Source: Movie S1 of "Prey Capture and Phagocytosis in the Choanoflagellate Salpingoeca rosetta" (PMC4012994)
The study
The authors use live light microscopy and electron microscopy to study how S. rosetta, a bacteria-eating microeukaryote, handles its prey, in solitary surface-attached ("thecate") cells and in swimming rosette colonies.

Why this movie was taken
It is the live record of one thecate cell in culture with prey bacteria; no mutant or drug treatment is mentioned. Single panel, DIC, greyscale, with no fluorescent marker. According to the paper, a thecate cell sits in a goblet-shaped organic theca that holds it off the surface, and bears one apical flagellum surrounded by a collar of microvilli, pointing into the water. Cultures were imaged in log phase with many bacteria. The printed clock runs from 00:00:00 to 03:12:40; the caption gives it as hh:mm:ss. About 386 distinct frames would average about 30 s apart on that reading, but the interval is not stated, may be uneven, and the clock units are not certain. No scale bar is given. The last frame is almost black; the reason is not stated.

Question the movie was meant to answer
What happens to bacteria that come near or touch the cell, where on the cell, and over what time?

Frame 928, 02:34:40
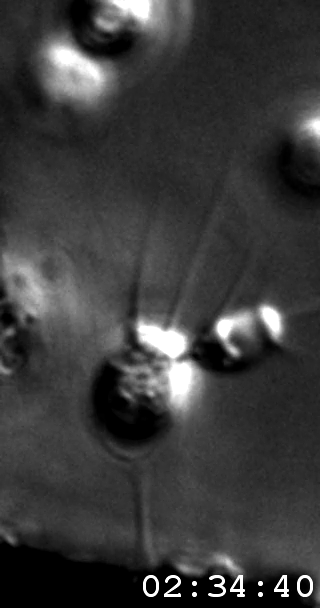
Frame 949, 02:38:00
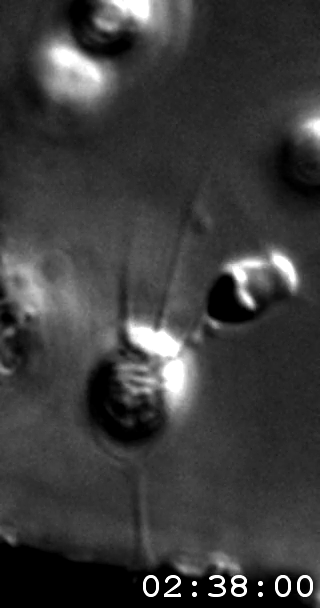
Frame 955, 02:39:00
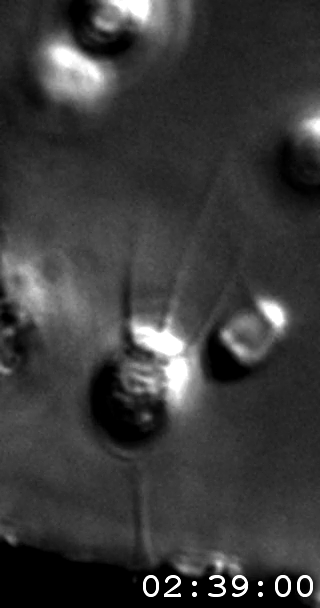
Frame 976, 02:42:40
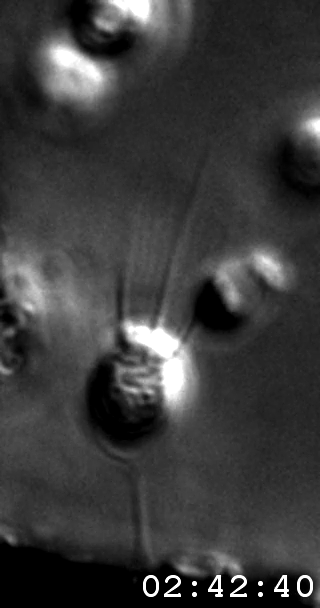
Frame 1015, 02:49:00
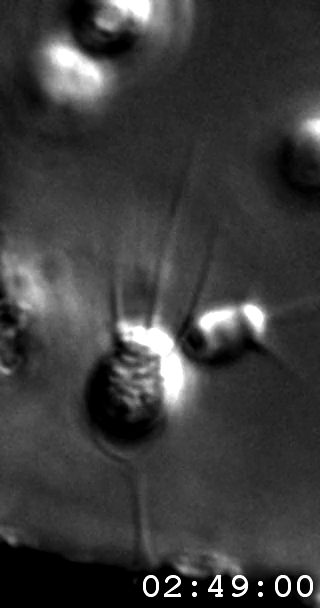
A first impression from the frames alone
Parallel transverse bands appear in the cell body during the late part of the recording. Seen: early frames show mottled, granular cytoplasm (34, 265, 529). By frames 859-892 the same region shows several near-parallel bands running across the cell's long axis. The ladder is clearest at 1039-1066, still traceable at 1090, and largely replaced by granular texture at 1114-1123. The notes only say the cytoplasm rearranges. Inference: this could be stacked elongated organelles or food vacuoles gathered after many meals, ER or mitochondrial cisternae, or transverse folds of the plasma membrane or theca caused by compression or bending. It overlaps most of the second cell's visit, so a mechanical origin is plausible, but it seems to begin slightly before that cell arrives. A change of optical section through a constant structure is the main dull alternative.

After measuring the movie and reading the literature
Stripes come into view inside a feeding choanoflagellate
In the one cell filmed, parallel stripes show for about 40 minutes where a smooth disc was seen earlier; a slow change in the viewed plane is the likeliest cause, but the film cannot tell this from a real rearrangement inside the cell.

The cause of these stripes is untested: it needs a z-stack or dye, which this film lacks, and the best indirect test came out weak. The stripes themselves are real, in one cell of one.

In the last quarter of the film three clear bright bars and a weaker fourth cross the cell body below the bright apex, 9-13 pixels apart, or about half a micrometre if the cell is 4-5 um wide. They match a late template in 105 of 119 analysed frames from 865 to 1101, against 1 of 432 before. Held-out windows agree (0.69-0.76, against 0.41-0.52 earlier).

The first reader's timing needs adjusting. The ladder emerges at 865-871, just before the second cell appears at 873, after a slow rise from about 720. It goes in one step at 1103, when the image of the cell shifts, and partly returns by 1121.

Continuous pressure from the visitor is not needed. With a template that leaves out all gap frames, the match is 0.751 while the visitor is away (11 frames, three gaps) and 0.739 while it is there. The gaps are brief, so folds that relax slowly remain possible. A purely optical fringe is unlikely: in the same frames the visitor matches at 0.48 and this cell at 0.67, although this cell's early frames reach 0.54 in that free-angle search.

What changed is less certain. Early on, the same place holds a smooth disc, which I take for the nucleus (inferred). As the disc match and theca sharpness fall over the film, the band match rises (rho -0.50 and -0.57 across 19 windows). But the changes from window to window are nearly unrelated (-0.01 and -0.27), and disc and theca had mostly changed by 661-839, before the bands. Cell position follows the bands late in the film (rho -0.59) but not early, and does not explain 873-941. So a changed optical section, uncovering organelles that wrap the nucleus, gets 50% and a true rearrangement about a third. Volume EM describes such a layer, with about 25 mitochondria in single cells; it does not show a ladder or its time course.

The paper does not mention the bands, and none of its figures shows them. Movie S2 shows no lasting ladder, though it is small and short; S3 cannot test it. What is left as new is a live ladder that comes and goes in a single thecate cell, perhaps only known anatomy coming into view.

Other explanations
1. Real reorganisation inside the cell (about 33%). For: gradual rise from about 720 to 1050; change in the cell without a matching step in focus proxies. Against: loss in one step at 1103 with partial return. Untested: no marker; meals were not counted against band strength.
2. DIC fringe, sharpening or compression (about 8%). For: near the resolution limit, beside a saturated cap. Against: no matching ladder for most of the film; in 877-941 the best match at any angle is 0.48 in the equally refractile visitor (max 0.55) and 0.67 in this cell. Caution: with free angle this cell's early frames reach 0.54, so the margin is modest.
3. Folds of membrane or theca from visitor contact (about 6%). For: rough overlap in time, and visitor area correlates with band match (rho 0.48). Against: bands precede the visitor (865-871 against 873); with a template that excludes all gap frames, match is 0.751 with visitor absent (11 frames, 3 gaps) and 0.739 present (28 frames). My first gap test (0.776, 0.768) had gap frames in its template. Limits: gaps are brief, absence is judged in one box, and slow-relaxing folds are not excluded.
4. Stacked ER or Golgi (about 3%). Cisternal spacing is far below 0.4 um (established knowledge); flat ER sheets were reported in colonial but not single cells.

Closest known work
PMC6481868 (opened by keyword passages): volume EM of single and colonial S. rosetta; central nucleus enveloped by a mitochondrial reticulum, basal food vacuoles, about 25 mitochondria per single cell, flat ER sheets only in colonial cells. Same: organelles around the nucleus, where the bands lie. Differs: fixed cells, thecate cells not in the passages read, no ladder, no time course. PMC6803389 (opened by passages): mitochondrial reticulum around the nucleus; static EM. PMC11934334 (opened by passages): no passage on organelle ultrastructure found. PMC4855756 (abstract opening only): flagellar apparatus. Searches on live organelle movement found nothing closer. Left as new: a live DIC ladder that appears and goes within an hour in one thecate cell; its cause is untested.

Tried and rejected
Adjacent-frame difference as a refocus or duplicate detector: never zero, uninformative. Cell registration drifts by several px, so template search was used. Serrated right edge as the same structure throughout: tooth positions inconsistent between windows. Axis angle as tilt: no relation, and spoiled at 1103-1119 by the visitor. Single-frame autocorrelation spacing: noisy, double spacing in some windows. First gap test had gap frames in its template; replaced. Focus and disc proxies as step-by-step predictors of the bands: failed (first-difference rho -0.27 to 0.05).

